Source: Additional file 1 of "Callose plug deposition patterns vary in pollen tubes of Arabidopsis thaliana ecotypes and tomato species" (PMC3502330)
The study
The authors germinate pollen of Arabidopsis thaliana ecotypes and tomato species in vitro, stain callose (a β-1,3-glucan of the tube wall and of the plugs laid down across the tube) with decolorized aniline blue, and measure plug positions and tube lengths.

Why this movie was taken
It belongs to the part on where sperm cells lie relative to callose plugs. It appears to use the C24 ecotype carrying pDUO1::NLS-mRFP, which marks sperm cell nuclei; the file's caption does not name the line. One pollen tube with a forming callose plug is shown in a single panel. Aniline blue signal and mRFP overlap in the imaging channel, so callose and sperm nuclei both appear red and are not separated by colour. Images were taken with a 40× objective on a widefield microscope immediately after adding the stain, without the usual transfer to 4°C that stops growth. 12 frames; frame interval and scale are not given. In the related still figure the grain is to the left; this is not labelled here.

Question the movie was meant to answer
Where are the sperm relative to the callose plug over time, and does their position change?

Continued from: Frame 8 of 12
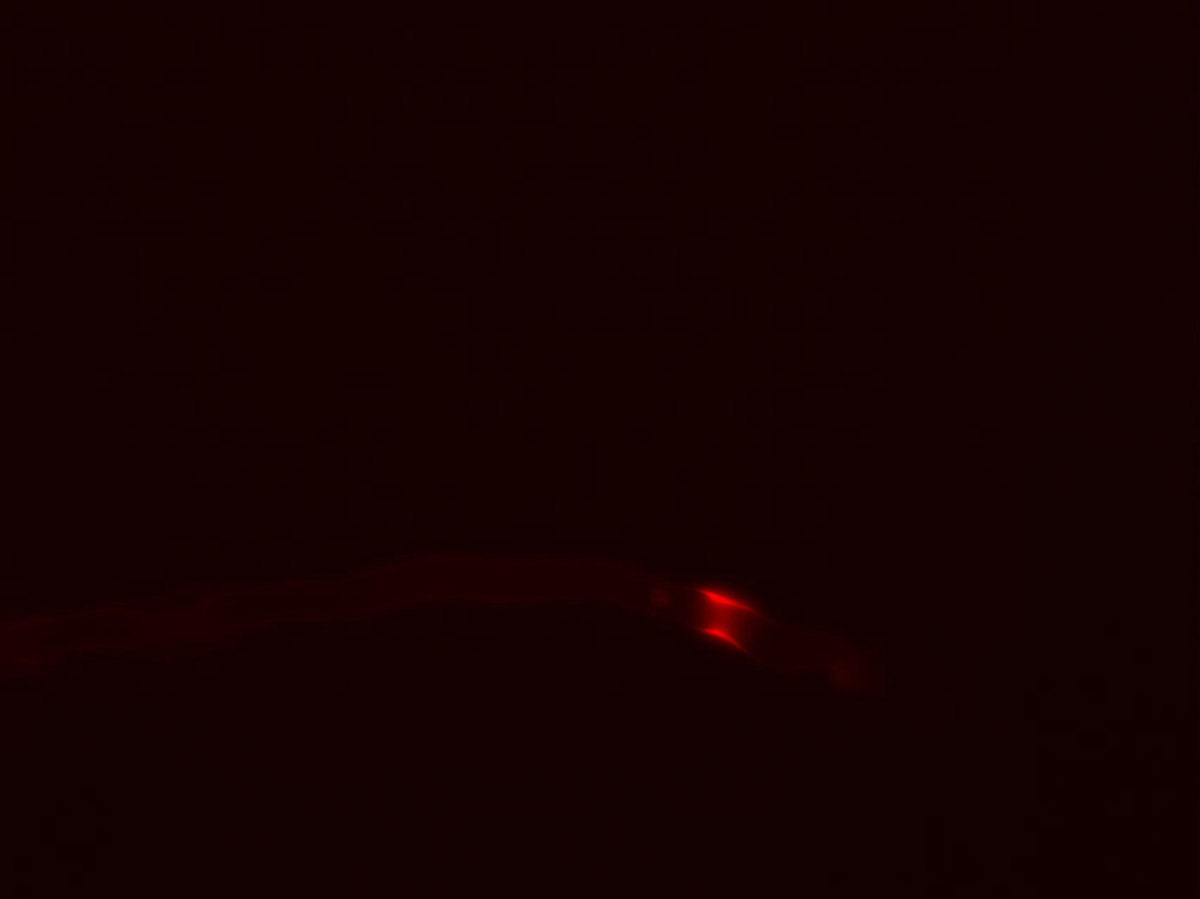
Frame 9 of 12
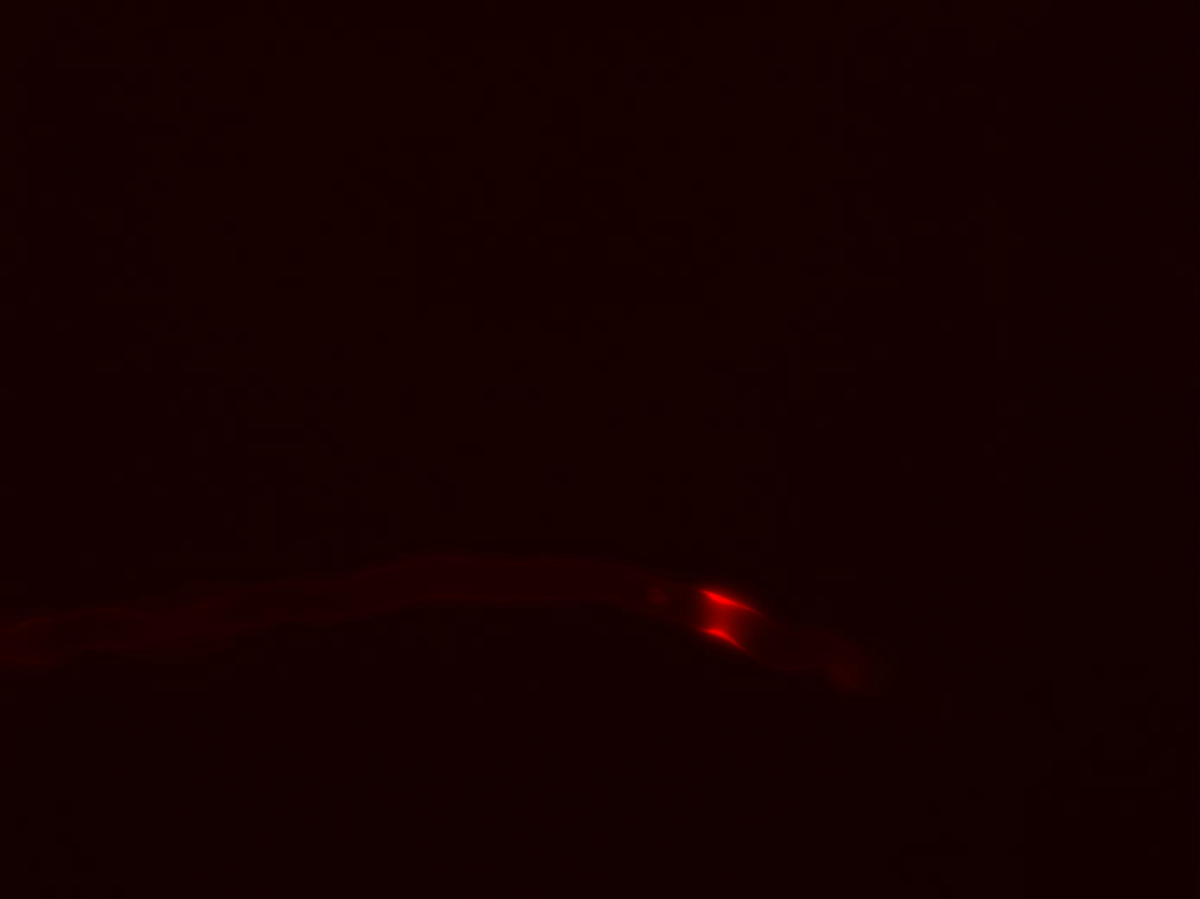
The putative sperm nucleus stays on the grain side of the plug and edges a little farther from it, by less than a tenth of a tube width. The step is small, but it matches the direction of every step since the body turned back, and it has now returned rather more than half of its approach. The drift is uneven but unreversed, as expected if rearward streaming or motor pull only slightly outweighs forward transport, or if a linked partner restrains the body. Nothing here separates those.

The body keeps its two lobes and its brightness, so there is no sign of it leaving the focal plane, bleaching or changing shape during the long retreat.

The callose collar keeps its wedges and spacing, so the plug has neither visibly closed nor let the body through. Past it, the subapical signal holds its place and the faint apex reaches no farther; tip growth remains undetected.

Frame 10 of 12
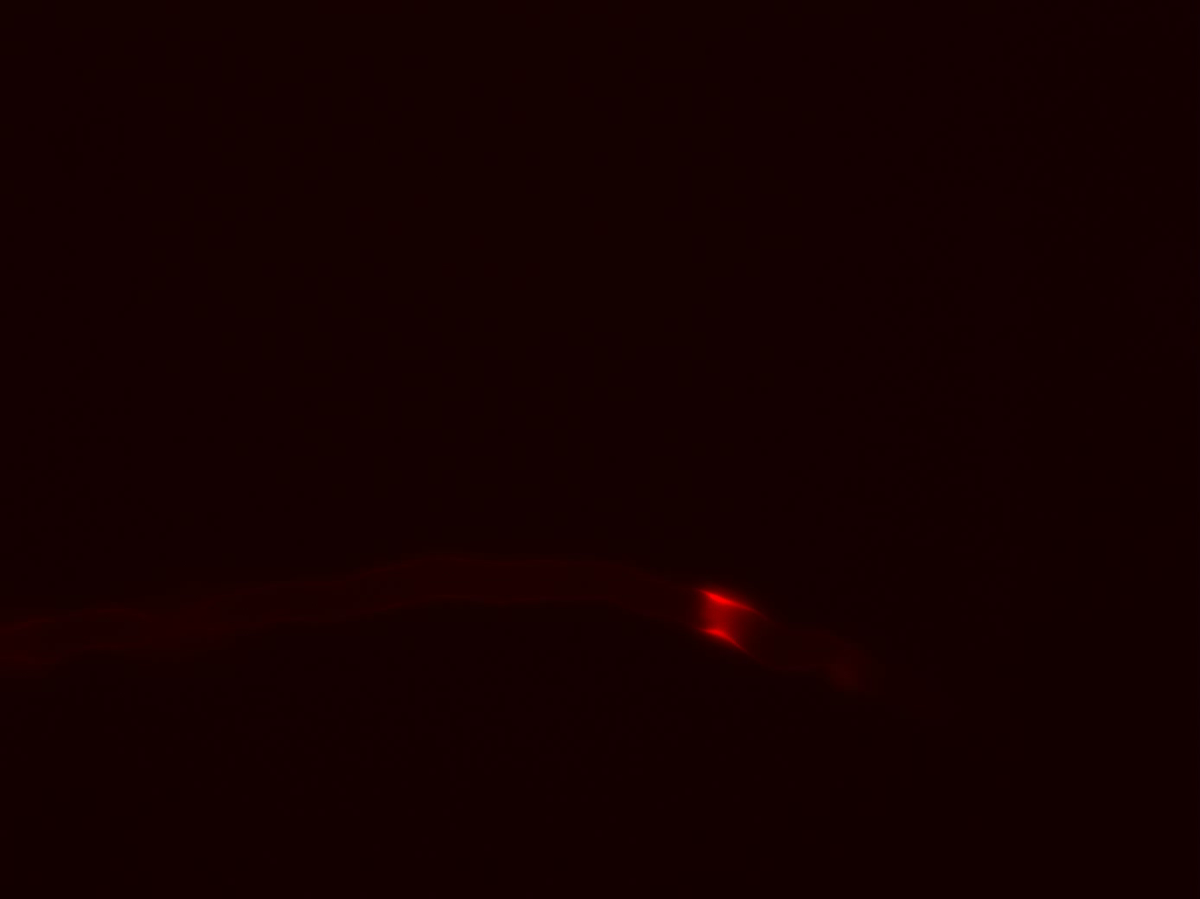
The putative sperm nucleus has very probably surged forward into the mouth of the forming plug. It is gone from its place behind the collar, and a compact patch of about the body's own size and brightness has appeared between the wedges, toward their grain-side end, as expected if mRFP now overlaps the callose. That is about one and a third tube widths in one interval, roughly twice either approach step if the frames are evenly spaced, so forward transport or streaming must have abruptly overcome the rearward drift. The retreat then looks like one phase of back-and-forth movement, and any restraint through the male germ unit was temporary.

The body could instead have left focus while new callose was laid in the collar, but callose would have to form a patch matching it in size and contrast at that moment, when the space between the wedges had been steady until now. The wedges keep their spacing; they dim slightly, probably from a small focus change. An open channel therefore probably remains and the plug is not yet a seal. Passage isn't shown: the subapical signal stays put and the apex shows no advance.

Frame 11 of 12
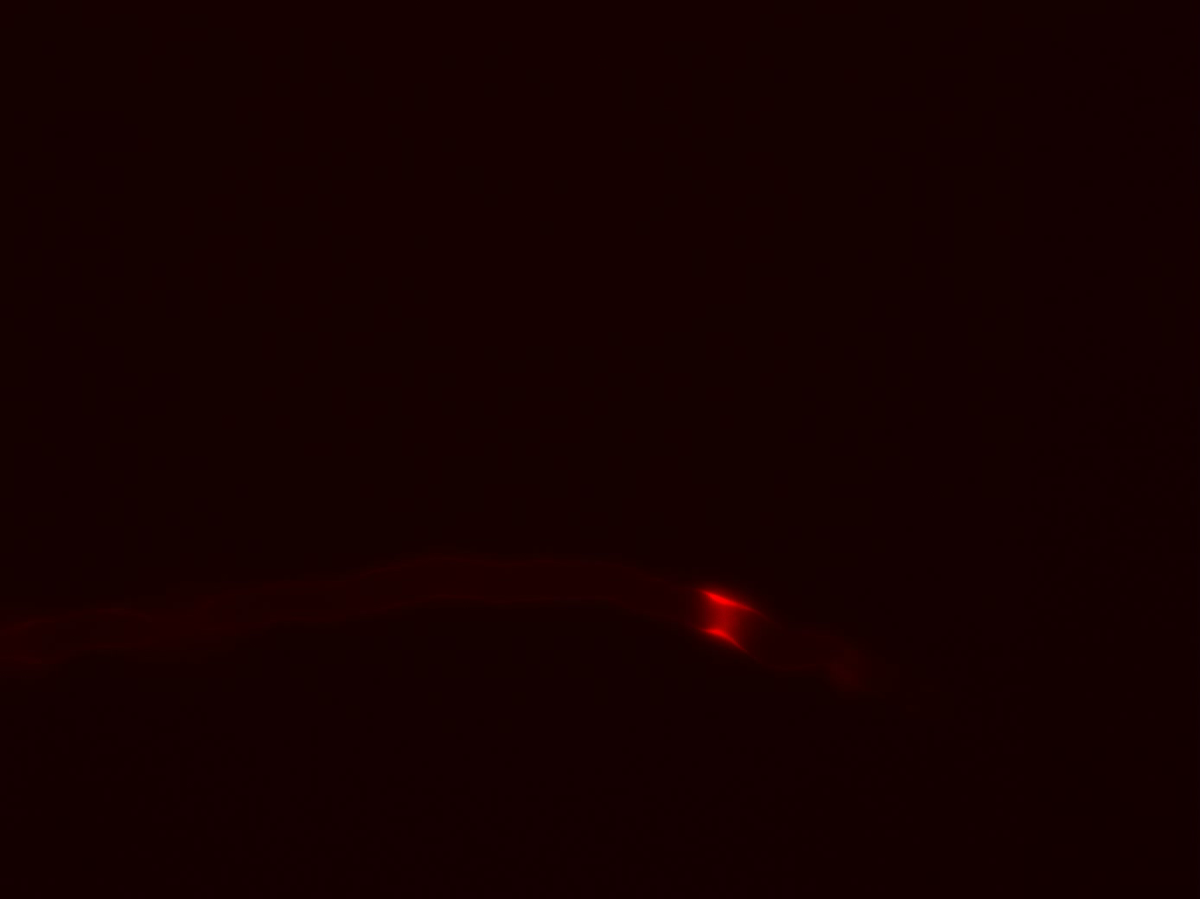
The putative sperm nucleus has very probably moved deeper into the plug's opening. The compact extra signal at the grain-side mouth has gone, and one of matching brightness now lies nearly half a tube width farther tipward, around the narrowest part of the collar, while the wedges themselves hold still. A passenger moving through the channel explains this shift better than newly laid callose, which should stay where it was deposited. It therefore supports the entry inferred in the previous interval and argues for an opening that still admits cargo.

The step is shorter than the surge into the mouth but nearly as large as the steps of the free approach, so the collar has not greatly slowed the body. In the optical section the gap is still somewhat wider than the body. Overlapping stain hides its outline, and no separate body has clearly emerged beyond the collar, so passage is not yet shown. A barely detectable speck near the faint apex is too weak to identify. The subapical signal holds its place and tip growth remains unresolved.

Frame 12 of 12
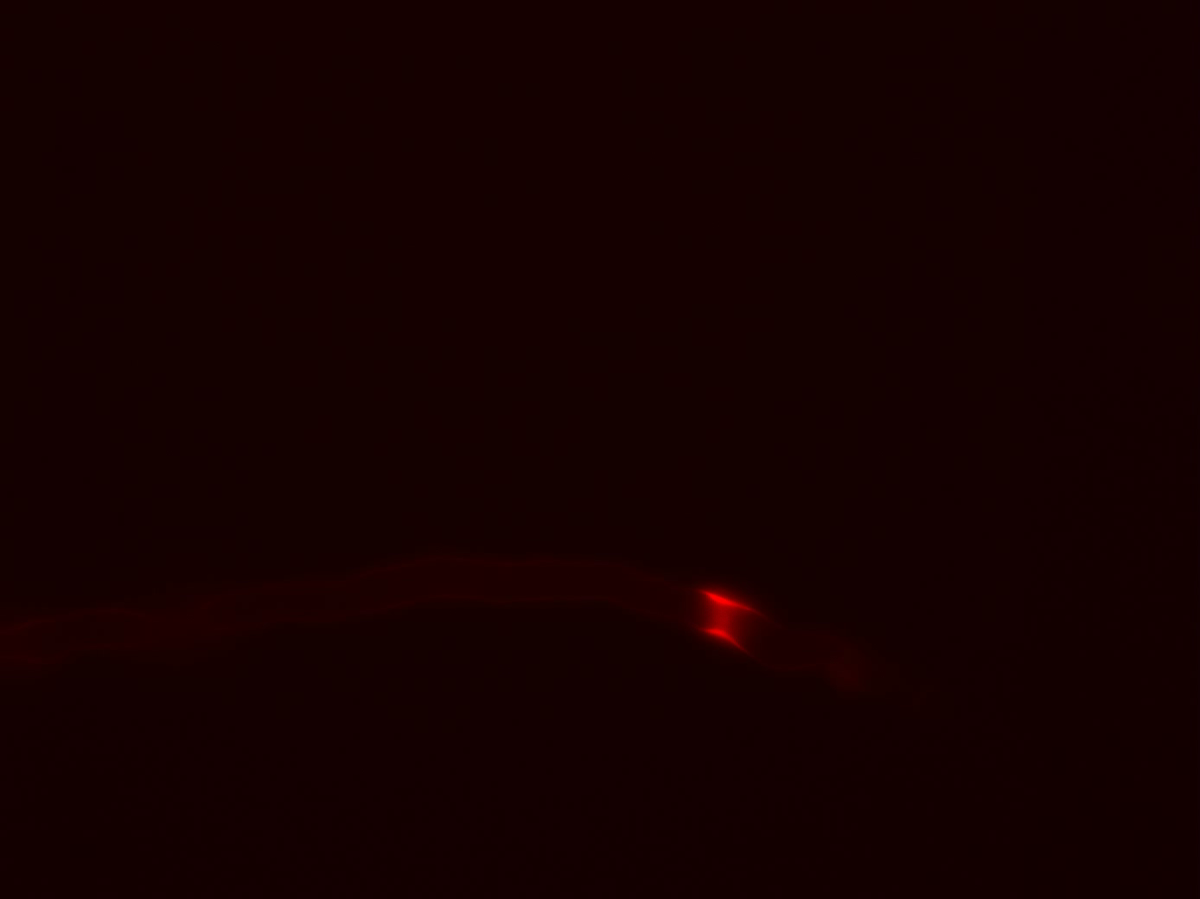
The putative sperm nucleus has very probably stayed in the plug's opening rather than passing through. The compact extra signal between the wedges keeps its brightness but sits about a seventh of a tube width closer to the grain, near the collar's middle. After two forward steps the body has turned back again, by about as much as each step of its earlier retreat, so it seems to shuttle inside the collar much as it did outside it. The persistence of this signal argues against the body having left focus.

No separate body has clearly appeared on either side of the plug, and the wedges keep their shape and spacing. The movie therefore shows a mobile body that approaches, retreats and very probably enters a forming plug, where it is when the record ends. Sperm position is apparently not fixed when callose deposition begins, provided this body is sperm chromatin. The subapical signal holds its place, the speck near the apex remains too faint to identify, and tip growth remains unproven.

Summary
A pollen tube is one tip-growing cell that carries two sperm. It can wall off its older part with callose built inward from the lateral wall. Here that plug looks like a partial collar throughout. Times are frame numbers, because no interval is given.

A small two-lobed body, probably one or both mRFP-marked sperm nuclei, is carried toward the grain-side face of the collar in frames 1–3, by about 0.6 tube width per interval. It turns back in frame 4 and drifts toward the grain through frame 9 at about a tenth of a tube width per interval, giving back somewhat more than half its gain. In frame 10 it disappears from behind the plug and a patch of matching size and brightness appears in the collar's mouth, about 1.3 tube widths ahead. That patch lies nearly half a tube width deeper in frame 11 and slightly back again in frame 12. This fits the forward runs, pauses and backward runs described for Arabidopsis sperm (PMC7921805), although the motor system is not visible here.

The collar changes little. The brightness between its wedges is almost steady through frame 9 and rises only when the body arrives. The stained wedges shift slightly tipward and bulge a little further inward on that side, by less than a tenth of a tube width, which could be slow deposition or focus drift. The faint apex shows no measurable advance.

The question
Position does change. The putative sperm lies on the grain side of the forming plug in frames 1–9, approaching in frames 1–3 and retreating in frames 4–9. It very probably enters the opening in frame 10, reaches about the narrowest part in frame 11 and is still there in frame 12. No separate body clearly emerges on the tip side, so passage is not shown.

Grain side assumes the same orientation as the related still, which the faint apical outline supports. Callose and mRFP share one signal, so identity is provisional, and inside the collar the body is followed only as added signal. The second sperm is not securely located: it could be the other lobe of the body, or the subapical signal.

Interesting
1. The body moves forward quickly and backward about four to six times more slowly. In other Arabidopsis tubes forward runs were only about 1.2 times faster than backward ones on average (PMC7921805), so this tube is unusually asymmetric, or its frames are unevenly spaced. I am confident of the asymmetry per interval, but not of its cause. Image labelled actin, microtubules and the vegetative nucleus together with the sperm at a known interval, then apply low-dose latrunculin or a microtubule inhibitor.

2. The forming plug seems to admit a sperm and not greatly slow it. The signal added between the wedges moves forward and back and matches the body in brightness, so a sperm in the pore is more likely than callose closing it. Confidence is moderate to high that the body entered, low on whether it will be trapped. Separate callose and mRFP spectrally, take confocal z-stacks, and follow the tube until the body emerges or the plug seals.

3. The subapical signal becomes fainter and about three times broader while staying nearly in place, with no loss of its total, as expected if it drifts out of focus. If it is the other sperm, a plug could form between the pair; but the two lobes of the moving body could already be both nuclei, which would leave this signal as wall callose. Confidence is low. A sperm membrane marker plus mRFP, imaged without aniline blue and then with it, would distinguish them.

